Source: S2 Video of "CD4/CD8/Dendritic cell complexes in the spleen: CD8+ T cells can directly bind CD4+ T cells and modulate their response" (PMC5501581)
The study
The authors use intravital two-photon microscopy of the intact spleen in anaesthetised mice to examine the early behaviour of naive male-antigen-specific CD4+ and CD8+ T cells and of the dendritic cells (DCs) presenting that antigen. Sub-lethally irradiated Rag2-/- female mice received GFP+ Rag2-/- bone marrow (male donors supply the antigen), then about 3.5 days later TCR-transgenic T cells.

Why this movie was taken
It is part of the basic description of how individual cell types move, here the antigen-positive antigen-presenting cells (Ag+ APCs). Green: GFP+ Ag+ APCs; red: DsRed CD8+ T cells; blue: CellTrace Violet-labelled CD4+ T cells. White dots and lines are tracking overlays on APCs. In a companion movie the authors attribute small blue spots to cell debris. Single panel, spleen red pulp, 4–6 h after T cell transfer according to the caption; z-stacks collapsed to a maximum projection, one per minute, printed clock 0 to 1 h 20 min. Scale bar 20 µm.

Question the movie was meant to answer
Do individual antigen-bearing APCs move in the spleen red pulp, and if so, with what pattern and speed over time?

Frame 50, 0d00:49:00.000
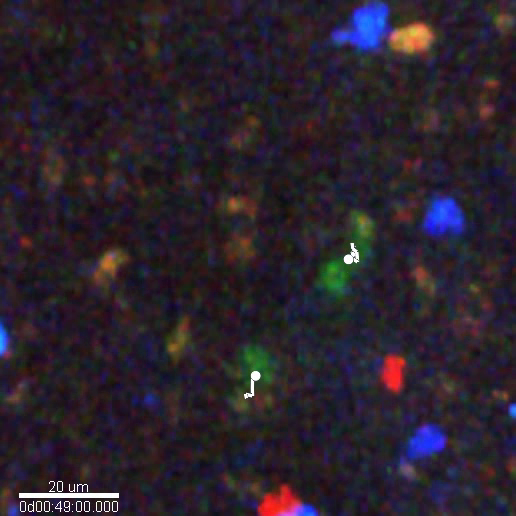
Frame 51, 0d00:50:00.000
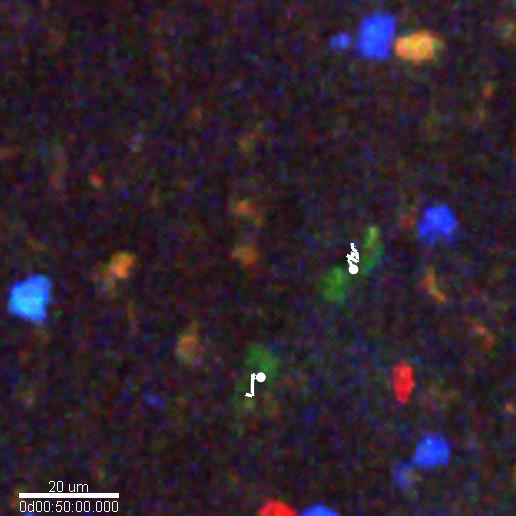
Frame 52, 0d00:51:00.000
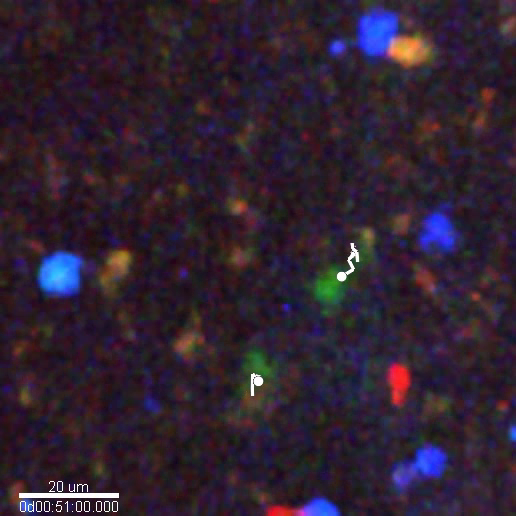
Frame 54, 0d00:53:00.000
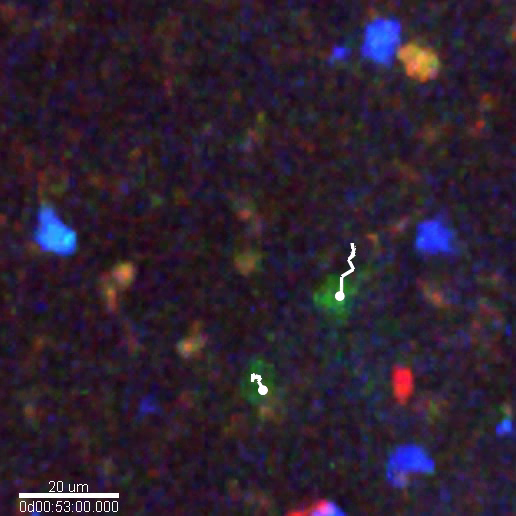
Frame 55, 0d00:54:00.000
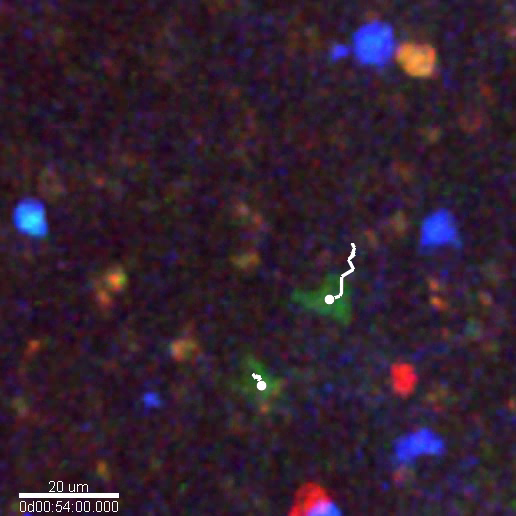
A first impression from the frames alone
Untracked autofluorescent cells creep in much the same direction as the APCs while nearby structures do not. Seen: two mixed-channel, cell-sized bodies each shift by very roughly 10 µm over about 25–30 min, broadly along the axis of net APC travel. Over the same time a small CellTrace Violet spot close to them, another mixed-channel body and the large autofluorescent macrophage shift much less. These distances are rough readings from contact sheets. Inference: resident macrophages or other unlabelled myeloid cells may share the APCs' slow heading, as expected from a common cue or a common cord or sinus. Alternatively this part of the pulp is shearing. In that case subtracting one average drift for the field would overestimate active APC travel, which bears directly on the movie's question.

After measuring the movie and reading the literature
Two unlabelled spleen bodies creep past slower neighbours
In one film of a living mouse spleen, two of the naturally glowing, unlabelled bodies shifted roughly 5–18 micrometres in about half an hour, broadly the same way as the two labelled antigen-carrying cells; simple smooth in-plane distortion does not explain it well, but whether they crawl, sit in a sliding layer or share a cue is untested.

What cannot be tested comes first: the file holds maximum projections only, without stroma or cell-type labels, so depth, crawling and guidance cannot be separated.

The movie asks whether antigen-bearing APCs in spleen red pulp move. The first reader noticed two untracked autofluorescent bodies moving too, and worried that the pulp was shearing.

The motion is there. Between frames 52 and 79, A shifts 14.3 and B 10.0 µm, while three other mixed bodies, a blue spot and the large macrophage shift 1.3-4.1 µm. A closes on the blue spot from 27.8 to 16.0 µm and B from 13.4 to 7.6 µm. Among 13 non-APC objects A ranks first and B second or third, but size depends on the reference: 8.6-18.3 µm for A and 5.8-14.2 for B over five reference sets, with references themselves moving up to 5.0 µm. In blind tracking, only A of 10 bodies exceeds 5 µm after translation, and B (4.9) is no larger than D (5.1) after an affine fit. B also fades and recondenses at frames 65-70.

The shared heading is weak. Of four shifting mixed bodies, three lie within 45 degrees of the APC heading and one is 80 degrees off; random headings would do as well with probability 0.051, and the objects were chosen afterwards.

Shear is a fair worry. Projections were aligned with StackReg, and S1's late half has drift that an affine fit removes. Here an affine fit to slow objects leaves A and B moving 16.0 and 11.9 µm, though right/top references alone give 8.6 and 6.6. APC1, APC2 and A move at different times. A single in-plane shear is unlikely. A sliding or tilting layer is a serious rival: A-B spacing is the fourth steadiest of 78 pairs, their velocities correlate at 0.54 (top three of 78), the macrophage dims threefold and new cells appear.

APC movement survives: net 20 and 25 µm with the global reference, 23 and 28 with the nearest slow objects; only if A and B were fixed tissue would it fall to 12 and 16.

Other movies show no clear repeat: S6 has 0 of 24 bodies over 5 µm. The text passages and Figs 1-5 examined do not mention it. The nearest paper found red-pulp DCs largely non-motile but probing. My reading, inferred at about 0.45, is slow creeping of one or two resident phagocytes: ordinary, useful mainly as a caution about drift references.

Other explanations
1) Depth-dependent sliding or tissue tilting, seen in projection (about 0.35, raised after). FOR: M dims from 102 to 34 units over f54-81; new red and blue objects appear from about f56; A-B spacing and velocity are unusually shared. AGAINST: A, B and the APCs are not in step. Not testable in a maximum projection.
2) In-plane shear or affine distortion, perhaps from registration, as the full explanation (about 0.1). FOR: projections were 'affined with StackReg'; S1's late half has position-dependent drift (residual median 4.0 -> 1.8 µm after affine); S5 shows radial streaks, which I read as processing; right/top references with affine lower A to 8.6 and B to 6.6 µm. AGAINST: the all-reference affine leaves A 16.0 and B 11.9 µm.
3) Common cue or common cord/sinus (about 0.05). FOR: 3 of 4 shifting bodies within 45 degrees of the APC heading; binomial chance 0.051 with random headings, 0.0625 for A and B alone. AGAINST: post hoc choice, E diverges by about 80 degrees, only 4 of all 13 objects lie within 45 degrees, staggered timing.
4) Identity switch: B about 0.2, A about 0.05; can coexist with the others.

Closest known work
Nearest: PMC3063765 (passages opened): intravital imaging of mouse subcapsular red pulp; YFP+ DCs, mostly F4/80+, largely non-motile but extending and retracting dendrites; LysM-GFP neutrophils patrol. Same tissue and myeloid cells; differs in labelled cells, with no slow creep of unlabelled autofluorescent bodies in the passages returned. What is left as new: a displacement of two such bodies in one field, cause unknown.
PMC7237890 (passages opened): red-pulp autofluorescence attributed to resident macrophages; T cells follow directional perivascular tracks. Differs: T cells.
PMC13721799 (passages opened): spleen imaging needs drift and autofluorescence correction; tissue can distort. Differs: white pulp, 3-photon.
PMC7187339 (passages opened): general review of intravital motion artefacts.

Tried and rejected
Block-wise phase correlation as drift field: quadrants disagree when accumulated (upper left r 0.38). First centroid tracker jumped between neighbours; replaced by detection plus linking. S1 as a wider view of the same recording: step correlations -0.22 (x) and 0.18 (y) at lag 0, no evidence. A and B as 'fixed' reference: net APC displacement falls from 20.4 to 11.8 and 25.3 to 16.1 µm; an illustrative bound, not adopted, since nearby C, D and the spot give 22.7 and 27.9. Common-heading test: 3 of 4, binomial 0.051, and post hoc, so not accepted.

